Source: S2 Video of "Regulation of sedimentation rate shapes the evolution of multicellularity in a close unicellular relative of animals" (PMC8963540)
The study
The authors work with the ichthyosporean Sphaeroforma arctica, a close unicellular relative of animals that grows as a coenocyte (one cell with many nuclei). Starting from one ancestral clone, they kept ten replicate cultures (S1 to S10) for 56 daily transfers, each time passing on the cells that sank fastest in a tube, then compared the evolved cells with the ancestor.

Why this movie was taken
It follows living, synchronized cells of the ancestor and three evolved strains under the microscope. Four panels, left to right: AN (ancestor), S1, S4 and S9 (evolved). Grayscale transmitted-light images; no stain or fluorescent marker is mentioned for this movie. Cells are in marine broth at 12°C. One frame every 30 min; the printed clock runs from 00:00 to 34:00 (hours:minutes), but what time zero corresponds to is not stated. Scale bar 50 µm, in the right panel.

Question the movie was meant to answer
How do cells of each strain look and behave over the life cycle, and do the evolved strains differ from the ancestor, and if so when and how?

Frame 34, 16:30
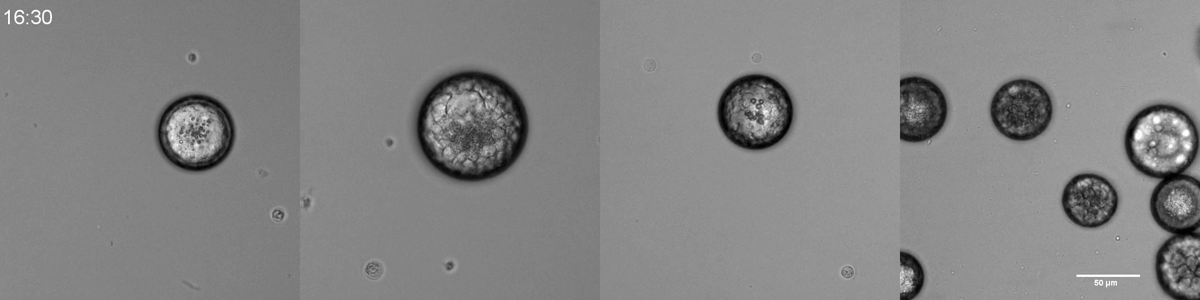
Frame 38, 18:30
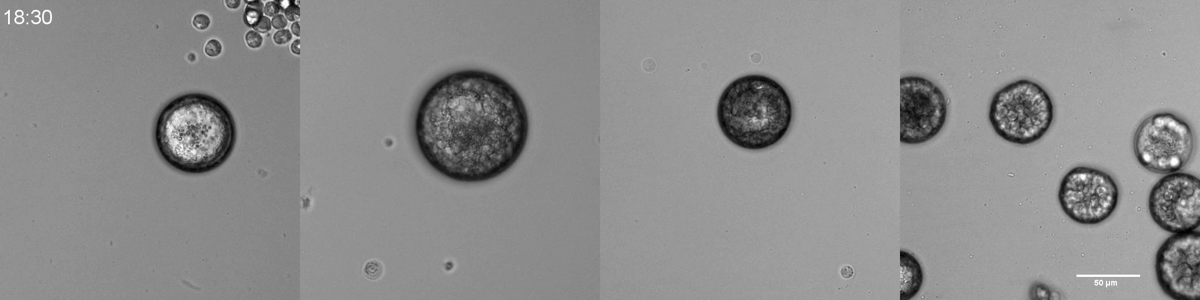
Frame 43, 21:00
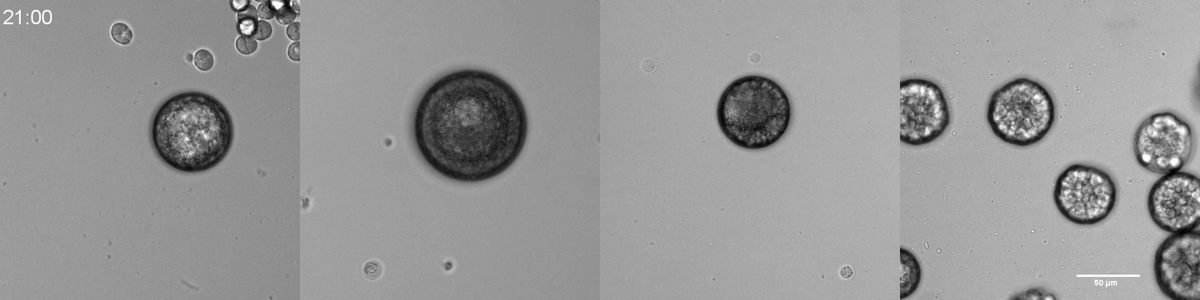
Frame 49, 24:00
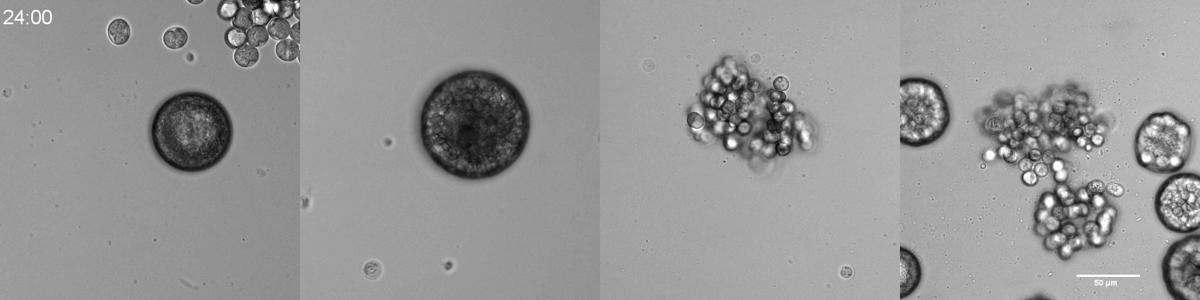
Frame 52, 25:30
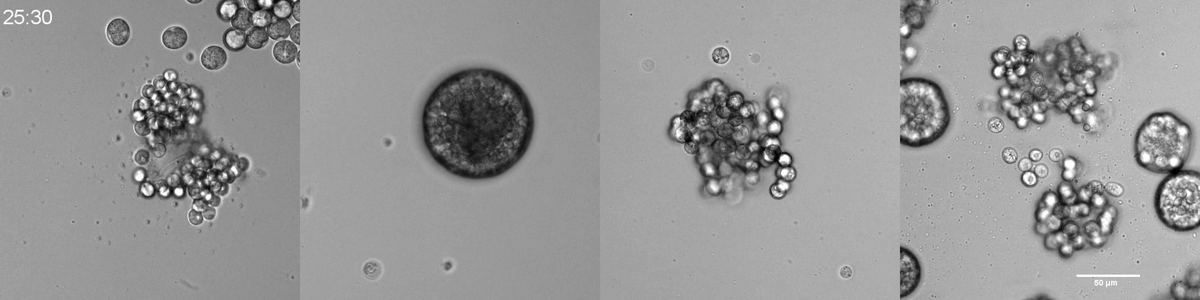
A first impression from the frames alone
The S9 coenocyte judged dead after its collapse later regains a dark, refractile, faceted outline. Seen: this cell swells with a ring of large bright globules (16:30-17:00), then by 18:00 is much smaller and pale with a weak rim. It does not disintegrate. From about 23:00, and clearly at 26:00-34:00, the same body has a thick dark polygonal outline and appears to widen slightly again. My notes called the collapse probable death. A dead, leaky cell would be expected to stay pale or fade. Inference: the collapse may instead be sudden discharge of fluid or vacuoles, or shedding of an outer envelope, with surviving daughters later pressing the remaining boundary into facets. It would then be an alternative, non-releasing route after the flip. A settling or focus change around a corpse remains possible.

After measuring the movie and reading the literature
A burst cell whose trapped remnants partly swell
One of seven evolved S. arctica cells in view swelled, suddenly lost about half its volume and looked like a dead shell, yet some rounded bodies left inside its wall, possibly surviving daughter cells, slowly enlarged while the shell became dark and angular.

Survival of daughters, the key claim, could not be tested: the movie has no viability or membrane marker and ends without release. What follows is one cell, 1 of 7 S9 coenocytes followed in the panel.

The observation holds. The uppermost S9 coenocyte of the touching group undergoes a flip-like internal change at frame 30 (14:30), swells from 30.5 to 34.2 µm radius by 17:00, and within one 30-min interval drops to 27.2 µm, losing about half its volume. Its interior is replaced at once (texture correlation 0.02). Left behind are a thin round wall, a granular centre that hardly moves again, and bright rounded bodies against the wall.

The recovery is real but partial. After 18:30 the rim darkens most on the left and lower left, is already dark on top, and stays pale on the right. Radius rises only about 4%, while departure from a circle triples. A focus drift should act more evenly and should not remodel the outline; the neighbour's rim is steady from frame 44, after a jump when released cells disturbed the field. Two of three tracked bodies enlarge: the clearest from 8.8 to 10.4 µm between frames 40 and 58, near one well-fitted free S9 daughter (10.4-11.7 µm), with a granular interior. The second grows until frame 55, when its fit fails. The third stays flat.

I favour partial lysis: an over-swollen, abnormally divided coenocyte bursts, and a few sealed-off compartments survive, grow in the relaxed wall and press it into facets (about 50%). Passive swelling of dead remnants remains a strong rival (about 35%). Loss of fluid or cytoplasm is supported; shedding of an envelope is not. A regulated 'alternative route' is unsupported, since two other S9 cells were also unreleased without collapsing.

The full sequence was not seen in either other movie opened. In S3 Video one S4 coenocyte shrinks from 29.1 to 24.4 px radius in 15 min and later forms uneven bodies, but a neighbour releases at that moment. No case was noticed in S4 Video.

Fig 3A prints this cell before and long after the collapse, uncommented; S3 Fig and the text passages found do not mention it. Lysis of S. arctica coenocytes after centrifugation is known. What is left as possibly new is enlargement of enclosed bodies inside a burst wall, in one aberrant cell: worth a live/dead and membrane-dye test, not a conclusion.

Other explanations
1. Dead cell with passive change (osmotic swelling of vacuoles or remnants, wall stiffening, bacterial growth), about 35%. For: abrupt volume loss, static centre, one flat body, small overall recovery, rod-like particles in the panel. Against: discrete granular bodies enlarge over hours to near the size of one well-fitted free daughter, and the outline bulges where bodies sit. Not excluded.
2. Focus change or settling around an unchanged corpse, about 7%. Against: left rim changes far more than top or right in the same frames; neighbour rim steady over frames 44-69 (-137 to -135); the outline itself is remodelled. A small tilt is not excluded.
3. Shedding of an outer envelope, about 4%. Against: no cast envelope in frames 35-38; thin wall still surrounds the contents.
4. Regulated non-releasing route, about 4%. 1 of 7 cells, nothing shows regulation; 2 of 7 were also unreleased without collapse, so non-release is not diagnostic.

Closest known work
Nearest: PMC13710129 (opened at keyword passages), S. arctica; after centrifugation about 40% of coenocytes show irregular invaginations and about 10% lyse, citing earlier work. Same: faulty cellularization and coenocyte lysis. Differs: imposed by centrifugation; no enclosed bodies enlarging in the burst wall in the passages read. That last part is all that is left as new here.
PMC6855841 (opened at keywords): normal cellularization and flip; Latrunculin A blocks flip and newborn cells. No such collapse in passages read.
PMC6013282 (opened at keywords): 'burst' is normal release; newborns can hold two or four nuclei; occasional earlier burst in dilute medium.
Coccidioides papers and PMC5607191 (Chlamydomonas hatching) were seen only as listings, not opened. The earlier centrifugation paper was not found in the open set.

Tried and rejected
A check failed (missing module). First rim analysis had a contaminated background window; redone with panel-mode background. Duplicate or spliced frames: frame differences never zero. Whole-field focus change: disfavoured by the sector pattern and the neighbour. Envelope shedding: none seen. A halo-like S. nootkatensis cell in S4 Video did not collapse. FM4-64 in the S4 cell of S3 Video rose smoothly from 26 to 54 and did not jump at contraction (54 to 47), but bright neighbours overlap, so it says nothing firm on viability.

